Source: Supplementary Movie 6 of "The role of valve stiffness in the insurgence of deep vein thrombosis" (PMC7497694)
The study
The authors build an artificial vein, a PDMS microchannel (about 300 µm wide, 80-100 µm high) holding a flexible two-leaflet valve of PEGDA hydrogel cured in place with UV light. They vary leaflet stiffness and flow, and study flow patterns and the behaviour of particles or blood around the valve.

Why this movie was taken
It is the whole-blood test of an asymmetrical valve, in which the two leaflets differ in stiffness; the upper leaflet is more flexible than the lower one. Human whole blood from healthy donors, with platelets labelled with calcein AM (fluorescent, shown in greyscale), is driven in pulses at 1 Hz between 0 and 300 mbar according to the movie description (the main text gives 0-250 mbar for whole blood). Single panel: the two curved structures are the valve leaflets, attached at the upper and lower channel walls. The printed clock runs from 00:00 to 46:36 min (apparently minutes:seconds). Scale bar 100 µm. The frame interval is not stated.

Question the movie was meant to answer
Do labelled platelets accumulate in a valve with leaflets of different stiffness and, if so, where and how does this change over time?

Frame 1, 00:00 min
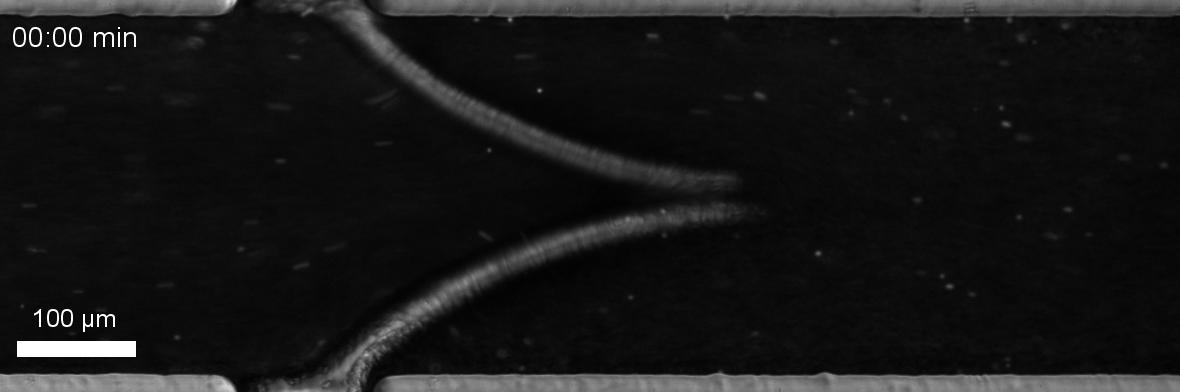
This is a minimal vein: whole blood is pulsed once a second past two hydrogel leaflets rooted in opposite walls and converging on a narrow central orifice. By their geometry, forward flow should run from the roots toward the tips. A rise in pressure pushes the leaflets apart, and they recoil as it falls. In real veins the pockets between leaflet and wall are poorly washed, and thrombi often begin there. This channel lacks endothelium and its anticoagulant surface, so any platelet capture would depend on flow, plasma proteins adsorbed to the material and the platelets' own activation. The test is whether a stiffer lower leaflet, which should bend less and probably stir its pocket less, gathers more platelets than its flexible partner.

Calcein, retained inside intact cells, reports where platelets are but not whether they are activated; the red cells are unlabelled. At the start the leaflet tips nearly meet, and the platelets are sparse and dispersed. Short streaks upstream show some being carried by blood during the exposure, while compact spots beyond the valve and in the pockets are slower or stationary. A few spots overlie the lower leaflet, but no aggregate is visible on either side. The leaflets' even glow is probably from the hydrogel itself, so accumulation must be judged against it.

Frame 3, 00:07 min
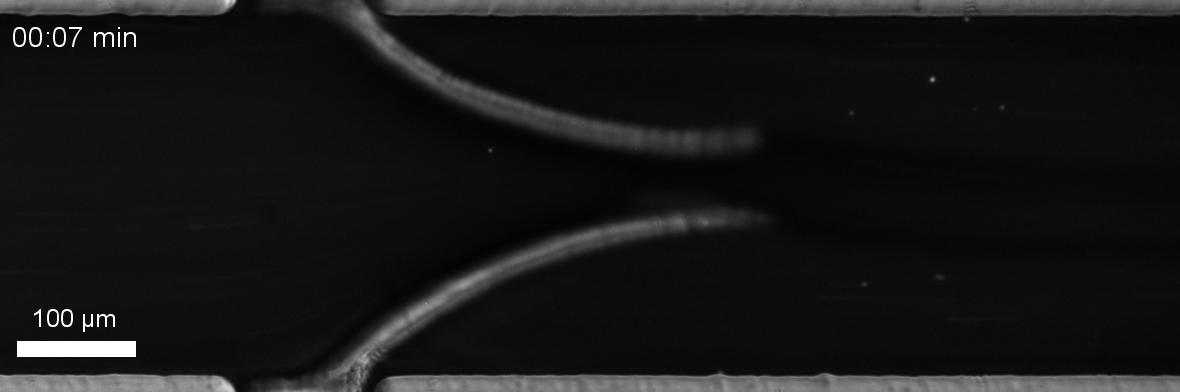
The valve is now caught in the driven part of a pulse: pressure has pushed the leaflets apart, and blood is passing through the widened orifice. Several 1 Hz cycles separate these frames, so this is a different phase, not a slow opening. The flexible upper leaflet does nearly all the moving, its tip swinging roughly 35 µm toward its wall, while the stiffer lower tip shifts only about 5 µm. The orifice therefore opens off-centre, as expected if the lower leaflet resists bending.

Platelets in the stream have lost their spots and short streaks, probably because they now travel fast enough to smear within one exposure; this is not platelet loss. Faint dark bands trailing from both tips probably mark the edges of a jet. A few platelets seem to hold position, including one between the leaflets, so they have probably stuck to the channel floor or roof. The spots over the lower leaflet are gone, so there is no sign of firm capture there, and neither pocket holds an aggregate.

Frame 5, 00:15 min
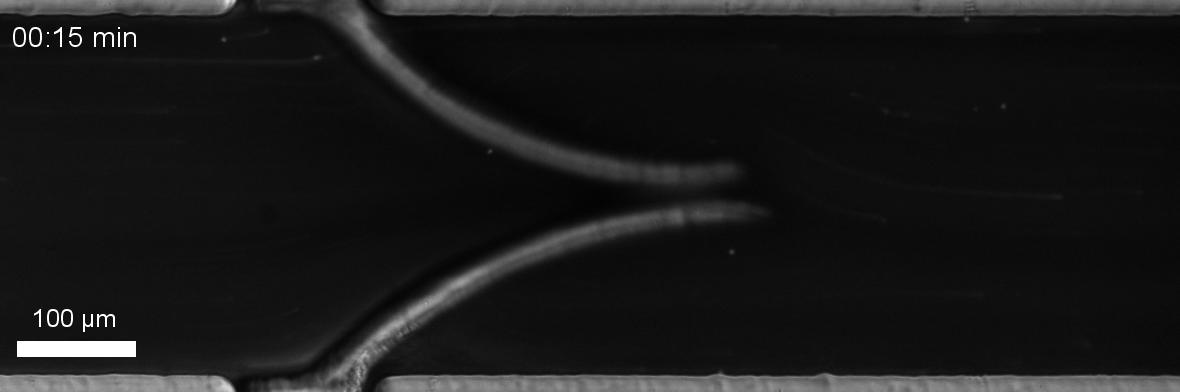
The valve is now in a lower-pressure part of a later pulse, and elastic recoil has brought the flexible upper leaflet most of the way back. Its tip lies about 28 µm closer to the midline while the stiffer lower tip has shifted only a few µm, so the asymmetry in bending repeats from cycle to cycle.

Blood is still moving, but slowly enough for some platelets to trace individual paths. Long curved streaks beyond the upper tip bend toward the axis, perhaps because the returning leaflet and weakening jet draw fluid inward; one exposure cannot give their direction.

The platelet between the leaflets has stayed put although the upper leaflet swung toward it, which supports adhesion to the floor or roof rather than to hydrogel. One downstream platelet also remains, but several others seen earlier are gone, so they were passing or only loosely held. Neither pocket has an aggregate.

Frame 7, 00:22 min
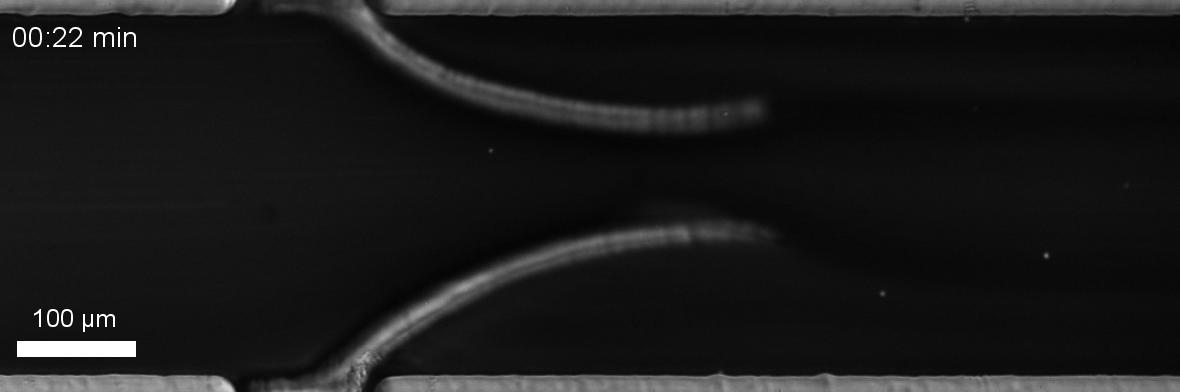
Pressure has opened the valve further than in the earlier driven frame, so this is probably nearer the peak of a pulse. The flexible upper leaflet has swung about 50 µm toward its wall. The stiffer lower leaflet has moved roughly 15-20 µm, so it is not rigid: under enough load it bends too, about a third as far. Its pocket should therefore get some stirring, but probably less than its partner's.

The platelet between the leaflets has not moved, although it now lies in a wider stream, which strengthens the case for firm adhesion to the floor or roof. The spots seen beyond the tips at 00:15 are gone, so any hold there was brief. Two new compact spots lie downstream on the stiffer leaflet's side, near the dark band trailing from its tip. They may be in slow fluid beside the jet or newly stuck. Neither pocket contains an aggregate.

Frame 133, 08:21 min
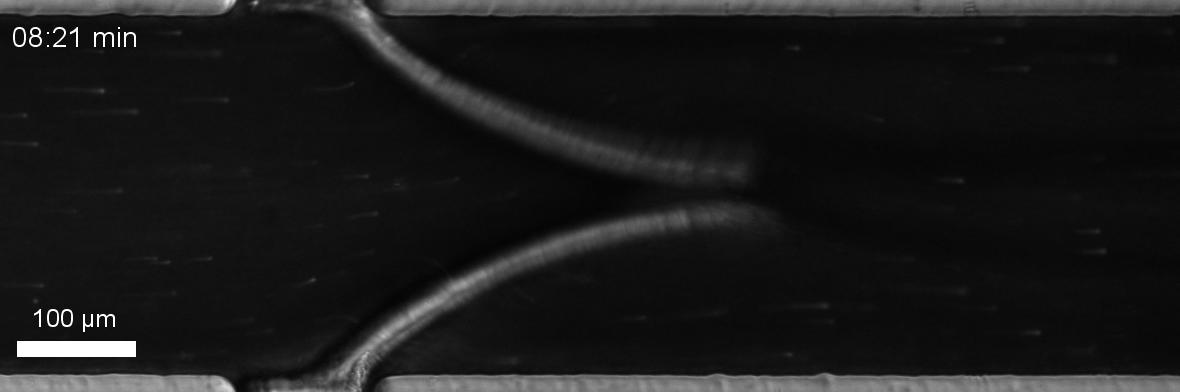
After about eight minutes of pulsing, the valve still cycles without visible clotting: neither leaflet nor pocket carries an aggregate. The flexible upper tip, caught about 50 µm closer to the midline than at 00:22, and the stiffer lower tip, about 15 µm closer, keep their earlier range and asymmetry, so no deposit is detectably stiffening or tethering either one.

Platelets touch surfaces during this interval but do not stay. The one between the leaflets held its site for roughly half a minute and had left it by 00:38, and the two downstream spots had gone by 00:30. Now and then a single spot appears on the stiffer leaflet, as at about 07:20, and is gone within seconds. Repeated shear probably dislodges them before stable bonds form.

Many platelets still circulate, tracing short streaks upstream and beyond both leaflets, including the lower pocket. Streaks brighter at their downstream ends, together with a blurred upper leaflet, fit forward flow slowing as the valve recoils. The pocket fluid therefore still moves in this phase. Capture may still need time for plasma proteins to adsorb and platelets to activate, but calcein cannot show this.

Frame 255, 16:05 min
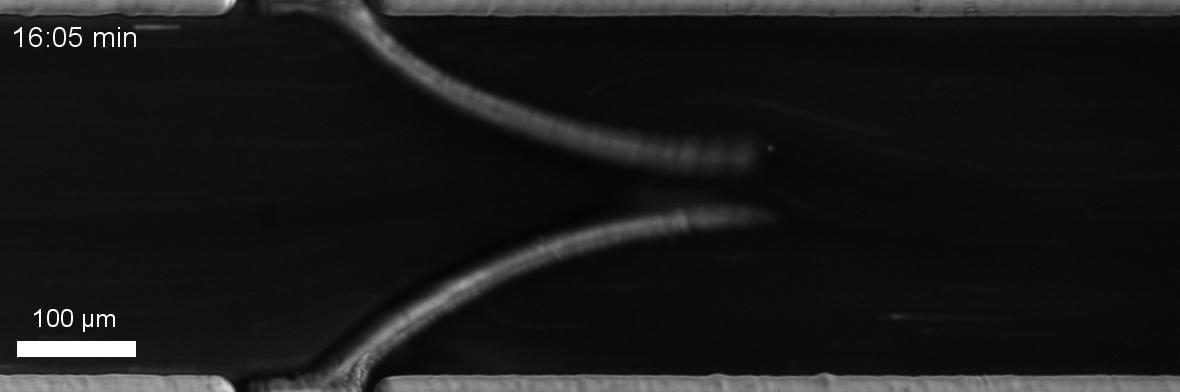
The stiffer lower leaflet has begun to hold probable platelets on its pocket-facing side, and the change came well before this moment. Isolated spots touched that face at about 09:30; from about 10:20 several appeared together near the tip, one a small clump, and since then almost every cycle has shown something attached there. In the pulses just before this frame, small spots hug that face and smear as the leaflet recoils, so they travel with it. Their number and positions keep changing, and only faint traces are visible now, so the hold is probably loose, with cells being exchanged along the surface. The rather abrupt start after ten minutes fits a surface or platelets that first had to become adhesive, though a chance arrival of one sticky clump could also have seeded it. The flexible leaflet shows no comparable spots, as expected if the stiffer leaflet's pocket is washed less, though a difference in surface chemistry could also contribute.

There is still no large compact aggregate, and both tips keep their usual range, so nothing detectably impedes motion. The sparse, long streaks here mark faster flow, not platelet depletion; many platelets reappear in slower phases. The short streak in the lower pocket fits slower fluid there. Faint haze on the lumen side of the lower tip is probably out-of-focus hydrogel, although a deposit at another depth is possible.

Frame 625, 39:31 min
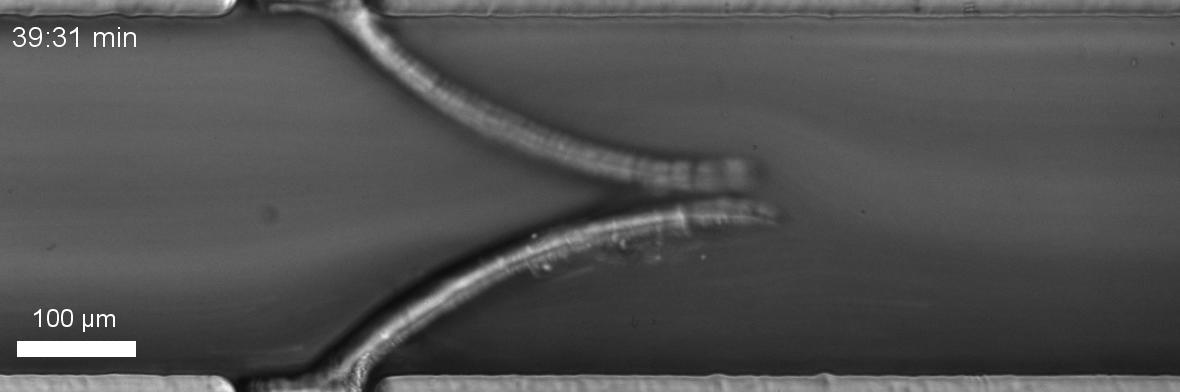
The stiffer lower leaflet now carries a sustained, patchy deposit on the pocket-facing side of its outer half, built up over more than twenty minutes. From about 16 to 33 min the attached material increased slowly and unevenly: clumps settled along the middle of the leaflet, brightened, moved and sometimes left. The present clumps persist through opening and recoil and move with the leaflet, so as a whole the deposit is held more firmly than at 16:05, although its parts still change. Some parts look like rings about 8 µm across, larger than single platelets; they may be white or red cells, or platelets out of focus. A small spot has recently settled on the lumen side too. The flexible leaflet remains free of comparable clumps, which supports weaker washing in the stiffer leaflet's pocket. Both leaflets still swing widely, so the deposit does not detectably restrict the valve.

The blood became several times brighter, mostly within about a minute from 34:10, while the walls brightened only slightly, so a simple exposure change does not explain it. Streams of different brightness run side by side through the valve. This fits blood with fewer red cells arriving, probably after red cells settled in the supply, because red-cell content alters how bright flowing blood looks (PMC9229591); calcein leaked into plasma is an alternative. Clearer blood also reveals more of the deposit, so its apparent jump at that time is partly better visibility. The lower pocket is darker than the stream in this phase, but it brightened along with the stream and varies with the pulse, so it is not holding stale blood for minutes.

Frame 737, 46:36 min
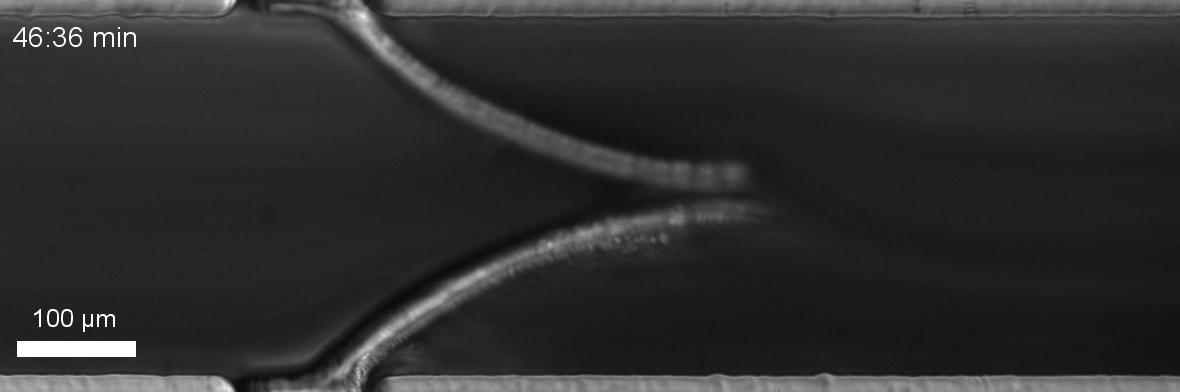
The stiffer lower leaflet keeps its deposit, but the deposit is being remodelled rather than clearly enlarging. The clumps that stood out farther from the tip have thinned, while a denser fringe occupies the pocket-facing side toward the tip. Darker blood hides faint material, but the shift remains when compared with similarly dark blood before 34:20. In the latest pulses this fringe spread into the pocket as the leaflet opened, smeared with motion and lay close against the hydrogel near closure. It is probably a soft, tethered mass of platelets, perhaps with other cells or fibrin, that gains and sheds pieces. The spot on the lumen side has meanwhile become a small cluster that stays at nearly the same place on the leaflet for most of this interval. Capture is therefore not confined to the pocket, although most of it is there.

The flexible leaflet remains free of comparable clumps. Both leaflets still move freely, the upper tip by about 60 µm and the lower by 25-30 µm, so the deposit neither blocks the orifice nor detectably limits bending. Capture favours the less mobile leaflet's pocket side, consistent with weaker washing, although its different hydrogel surface may contribute.

The blood darkened again, mostly between about 43 and 46 min, making lasting calcein leakage a less likely cause of the earlier brightening; a passing drop in red-cell content fits better. While the stream darkened, the deep corner of the lower pocket stayed lighter for a minute or so before matching it. Fluid there probably exchanges slowly but is not stagnant; the upper pocket also stayed lighter, so slow exchange is not special to the stiff side.

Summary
This artificial vein turns pulsatile pressure into asymmetric valve motion. Each rise in pressure spreads the leaflets and each fall lets them recoil, but the flexible upper leaflet does most of the moving (about 60 µm at its tip, against 25-30 µm for the stiffer lower one over the full range). The orifice opens off-centre, and the lower pocket is probably stirred less.

For the first nine minutes, calcein-labelled platelets passed through or paused briefly on the channel or leaflet without building an aggregate. From about 10:20 spots and small clumps were present on the stiffer leaflet's pocket-facing side in most cycles, held loosely and exchanging. Material there increased slowly and unevenly to about 33 min. By 39:31 that side carried patchy clumps that moved with the leaflet, and a small spot had settled on its lumen side. By 46:36 clumps farther from the tip had thinned, a soft fringe persisted toward the tip, and the lumen-side spot had become a small cluster. Neither leaflet's swing changed detectably and the orifice never blocked. The blood brightened mostly within about a minute from 34:10, then darkened between about 43 and 46 min without fully returning to its starting level.

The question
Yes: probable platelets accumulate, mainly on the pocket-facing side of the outer half of the stiffer, less mobile leaflet. Sustained capture is absent at 00:00-08:21, begins at about 10:20, is established well before 39:31, and is remodelled toward the tip at 46:36. The flexible leaflet shows no comparable clumps. The movie description calls the build-up exponential, but this movie does not let me confirm that: growth was slow and uneven while the blood was dark, and the sudden apparent increase after 34 min coincided with clearer blood, which reveals more of the deposit. It is one channel at one focal plane, and platelets cannot be separated from other cells or glowing hydrogel. In the paper's symmetric-valve movie, spots sit on the pocket sides of both leaflets and a mass builds and shrinks at one tip, so the one-sided deposit here fits the asymmetry. It does not prove that stiffness is the cause, because hydrogel surface chemistry may differ too.

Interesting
First, the deposit favours the moving outer leaflet, not the deepest corner of the pocket, so stasis alone may not explain capture; slow recirculation near the tip may deliver platelets there. In a similar endothelium-coated valve, platelets instead collected at the lumen side of the flexible leaflet's tip (PMC10174463), so lining and flow probably matter as well as stiffness. I am moderately confident of the location, but not of the mechanism. Mapping flow with tracer beads and exchanging the leaflets' positions would test it.

Second, early attachments were brief, and leaflet capture began rather abruptly after about ten minutes. Plasma proteins may first have to condition the hydrogel, or platelets may have to activate. Confidence is low to moderate, as a chance arrival of one sticky clump could also seed capture. Precoating with fibrinogen or albumin, with P-selectin labelling, would distinguish these.

Third, the change in blood brightness acts as an accidental washout test. Red-cell content probably fell for about ten minutes. The lower pocket brightened with the stream, but its deep corner lagged by a minute or so when the stream darkened, and the upper pocket lagged too. Both pockets therefore seem to exchange slowly without being stagnant. Confidence is low, because streams of different brightness ran side by side and the blood supply was not recorded. Labelling red cells, measuring outlet haematocrit and injecting a dye pulse would test this.

